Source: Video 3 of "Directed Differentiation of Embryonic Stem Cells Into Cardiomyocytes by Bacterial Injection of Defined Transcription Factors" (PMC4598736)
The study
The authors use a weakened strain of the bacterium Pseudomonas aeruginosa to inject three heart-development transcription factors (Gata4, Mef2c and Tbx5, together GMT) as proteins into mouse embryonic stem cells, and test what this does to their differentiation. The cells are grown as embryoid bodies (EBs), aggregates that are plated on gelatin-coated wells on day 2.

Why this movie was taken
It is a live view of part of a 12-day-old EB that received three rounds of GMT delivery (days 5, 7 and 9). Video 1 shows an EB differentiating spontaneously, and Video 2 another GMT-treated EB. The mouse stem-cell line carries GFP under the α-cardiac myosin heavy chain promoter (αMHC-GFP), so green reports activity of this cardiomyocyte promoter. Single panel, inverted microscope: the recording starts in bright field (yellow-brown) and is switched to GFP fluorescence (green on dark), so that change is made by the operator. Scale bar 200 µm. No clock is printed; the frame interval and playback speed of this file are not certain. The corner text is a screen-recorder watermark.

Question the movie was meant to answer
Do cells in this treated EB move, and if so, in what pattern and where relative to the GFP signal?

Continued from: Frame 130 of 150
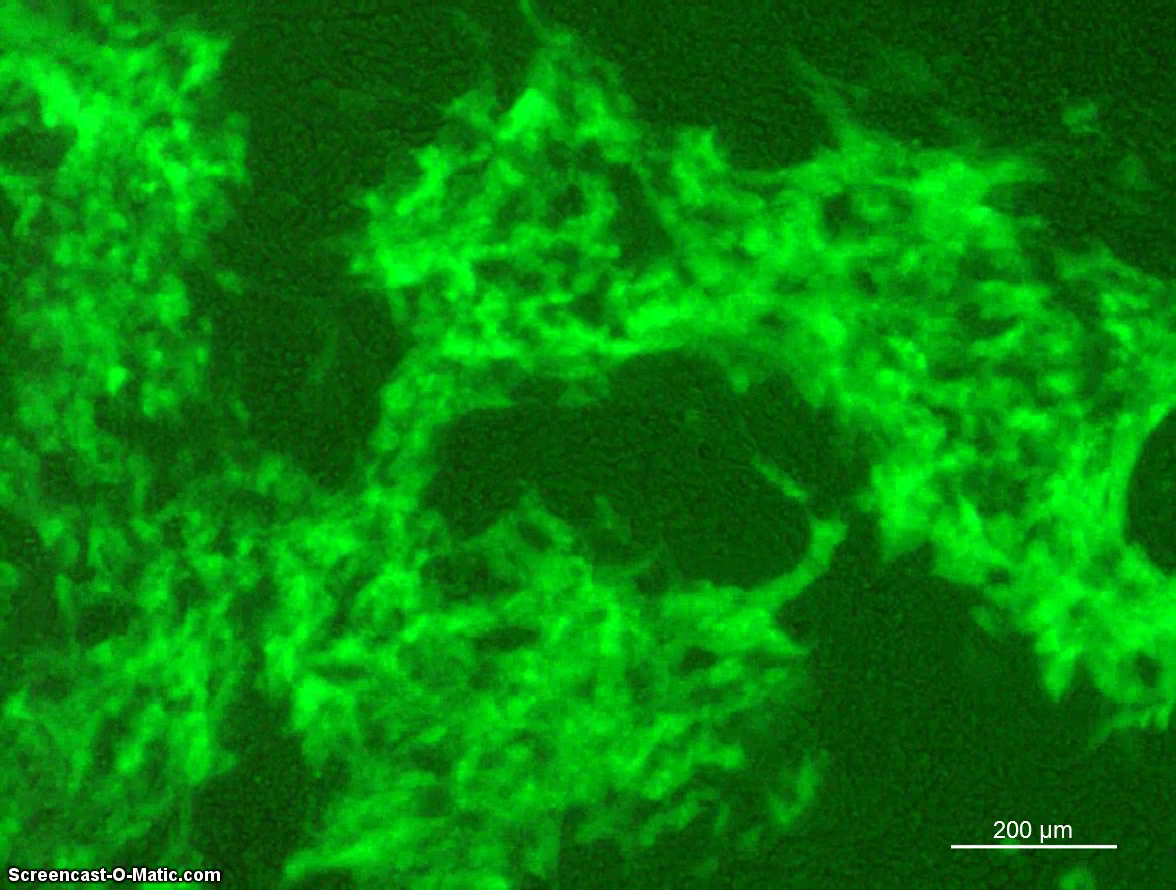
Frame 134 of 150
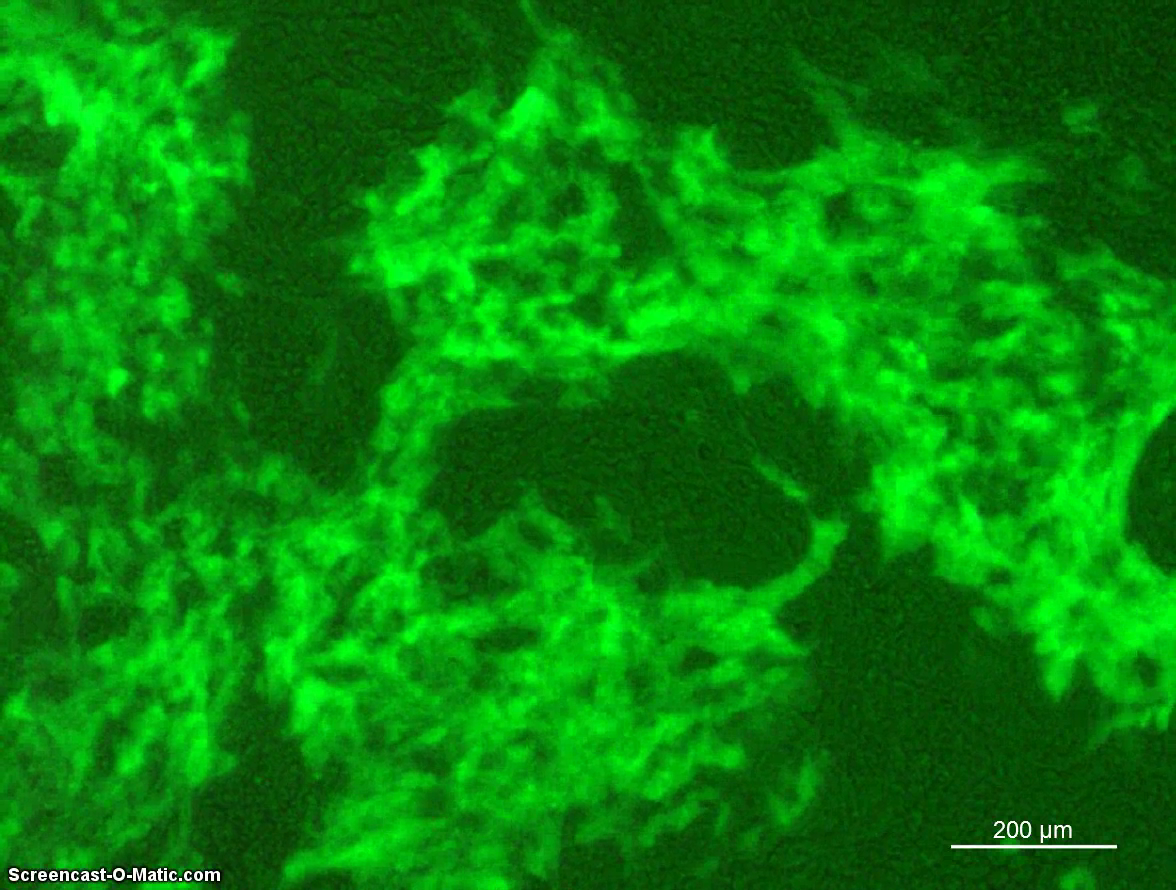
The contraction that began in the left strip now crosses the αMHC reporter-positive sheet and ends. At frame 132 the left flank and top of the meshwork are drawn inward by about 4 µm and cells beside the rounded rim are displaced by about 7 µm, while the upper left strip has already recoiled most of the way. By frame 134 nearly all the tissue is back at rest, with only the rim cells still about 2 µm out of place. Contraction and relaxation thus both reach the right side last, as expected if one excitation wave triggers calcium release in each region in turn.

The upper edge of the left strip sits farther into the unlabelled corridor at frame 134 than at frame 130. This is its return to rest: at frame 130 it was pulled back by its own contraction. The finger-like end of the lower sheet moves by only about 1 µm, so the gap in front of it is a poor place to look for beating. Its cells may be pulled about equally from both sides, or be held by their attachments.

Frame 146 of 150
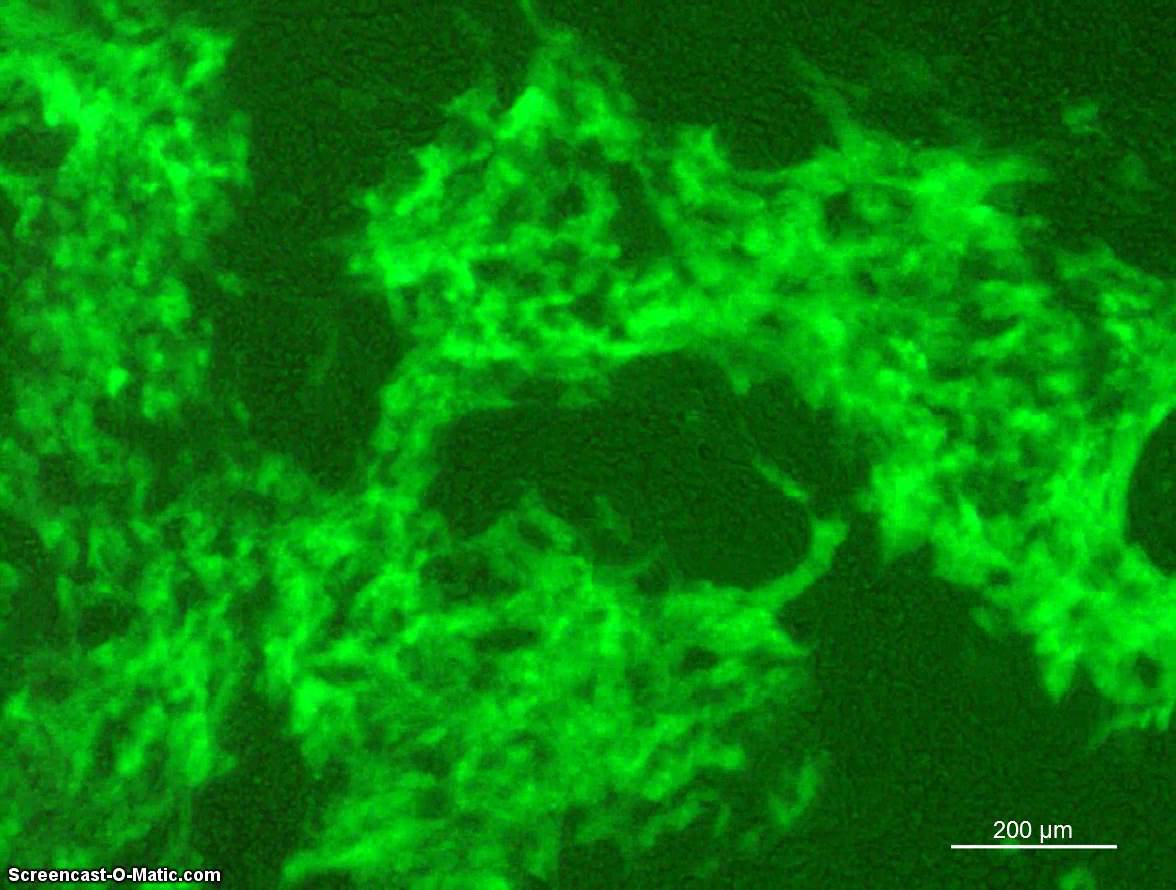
The αMHC reporter-positive cells pass through the rest phase between two beats. The last of the displacement near the rounded rim is gone by frame 136, and from then to frame 144 the meshwork, the strand, the lower sheet and the aligned bundle all hold their places to within a fraction of a micrometre. During this time calcium is presumably back in its stores, and the pacemaker cells are drifting toward threshold.

At frames 145 and 146 the upper part of the left strip shifts by about 1.5 µm while the rest of the sheet stays still. The shift is small but well above the residual jitter, it lies where the earlier beats began, and it comes 16 frames after the onset at frame 129, so it is probably the first sign of the next contraction.

The labelled cells return to the same resting positions after each beat, which gives no sign of migration. Steady GFP reports promoter history, not these calcium cycles.

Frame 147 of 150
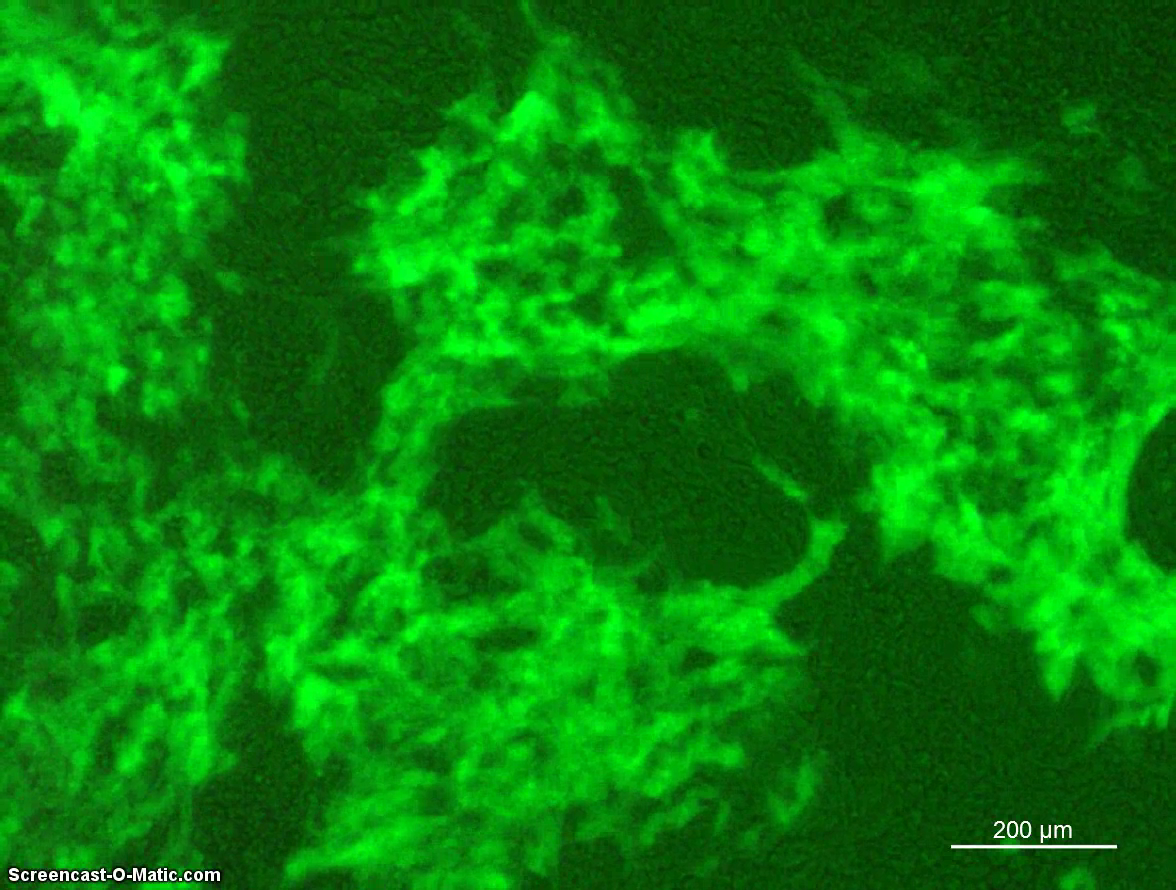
The αMHC reporter-positive cells contract across the whole field in this one step. The upper left strip is pulled 5 to 8 µm away from the unlabelled corridor, the meshwork's left flank and top move inward by 4 to 5 µm, the base of the finger-like end by about 3 µm, and the cells beside the rounded rim by about 4 to 5 µm. The pattern of movement matches the earlier beats, with different regions moving in different directions toward their own labelled patches, so it cannot be drift of the field.

Relative to a full beat the left side is at its strongest and the right side is still building, which again fits excitation arriving from the left. The recording shows contraction within one frame because images are refreshed only every few frames, so its speed cannot be read here. Together with the early movement of the strip just before, this beat keeps the rhythm of about 17 to 18 frames. Labelled cells probably generate the force, with myosin shortening their myofibrils after calcium release, while GFP itself stays steady.

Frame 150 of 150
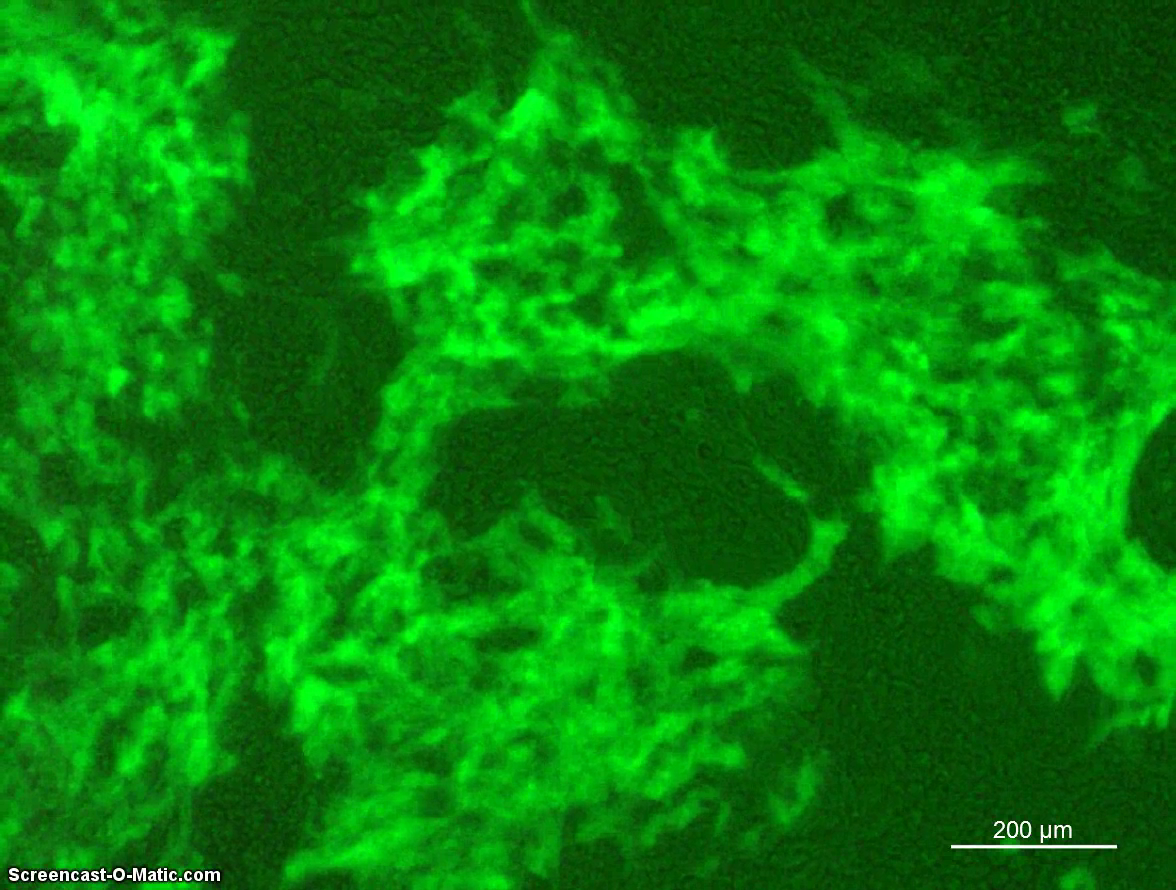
The αMHC reporter-positive cells hold their contraction to frame 149 and are partly relaxed when the recording ends. By frame 150 the left strip has recoiled to about 1 µm from rest, the left flank and top of the meshwork to 1 to 2 µm, while cells beside the rounded rim are still displaced by about 6 µm. The strip's upper edge therefore appears to lean back toward the unlabelled corridor: this is relaxation, as calcium is pumped away and the stretched surroundings pull the cells out again. The right side relaxes last, as in every earlier beat that could be followed.

The tissue thus shows widespread cardiac promoter activity in cells that contract rhythmically, about every 17 to 18 frames, both in bright field and in fluorescence. It shows no sign of migration. The cells must have working myofibrils, calcium release and electrical coupling or a shared pacemaker, although none of these is seen directly. Steady GFP reports past promoter activity only, and without an untreated comparison here, the movie cannot attribute their cardiac fate to the injected factors.

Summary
This embryoid body has spread into a crowded mixed tissue by day 12, and it beats. Injected GMT protein has probably gone by then, so αMHC promoter activity should depend on the cells' own cardiac gene network. In bright field the tissue contracts four times, with onsets at frames 5, 22, 40 and 58, each over by about six frames later. The operator switched illumination around frames 69 to 82, hiding the beat due near frame 76. From frame 87 to 103, changing excitation revealed GFP already made, in branching sheets over 1 mm across that cover about half the field. The same beat continues in these labelled cells, with onsets at frames 94, 111, 129 and about 146, so the rhythm of 17 to 18 frames keeps its phase through the switch. In each beat cells move a few micrometres, up to about 8 µm, and those beats that can be followed to the end return to rest. Labelled tissue shrinks by about 2% in area while unlabelled areas are, on average, slightly stretched. The left side contracts and relaxes first, the right edge last. GFP records accumulated promoter activity, so its steadiness says nothing about calcium cycling.

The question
Yes: cells in this treated embryoid body move, as rhythmic contraction and recoil without migration. The pattern is a regular beat that crosses the field from left to right, and shortening coincides with αMHC reporter-positive tissue: the patches that shrink in bright field are those later seen to carry GFP. Unlabelled areas, such as the ground around the oval patch, move less and are probably dragged. A companion GFP recording, which shows the same field, beats in the same order at a similar spacing. A field from a spontaneously differentiated body has only scattered positive clusters, and just two of them visibly twitch. Single fields cannot attribute this difference to GMT, and without a known frame interval no rate can be given.

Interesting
First, smooth patches in bright field lie within αMHC-negative areas: the oval patch beside the lower finger and the rounded area at the right edge (frames 1 and 130). They may be endothelial, epithelial or stromal cells that exclude cardiomyocytes. I am fairly sure of the overlap and unsure of identity; lineage-marker staining would test it.

Second, labelled cells curve along the right-hand rounded rim, and cells beside it slide roughly along the rim by about 7 µm, among the largest movements in each beat. Tension at this boundary may align their myofibrils. The alignment and movement are clear but the cause is a guess; α-actinin staining and laser cutting of the rim would test it.

Third, the left strip leads each beat although an unlabelled corridor separates much of it from the meshwork. The pacemaker may lie in the strip or beyond the field, with excitation reaching the meshwork through the lower sheet and the strand, or across unlabelled cells that conduct passively. I am confident of the order and unsure of the route. Fast calcium or voltage imaging, connexin 43 staining and cutting the strand would separate these possibilities.

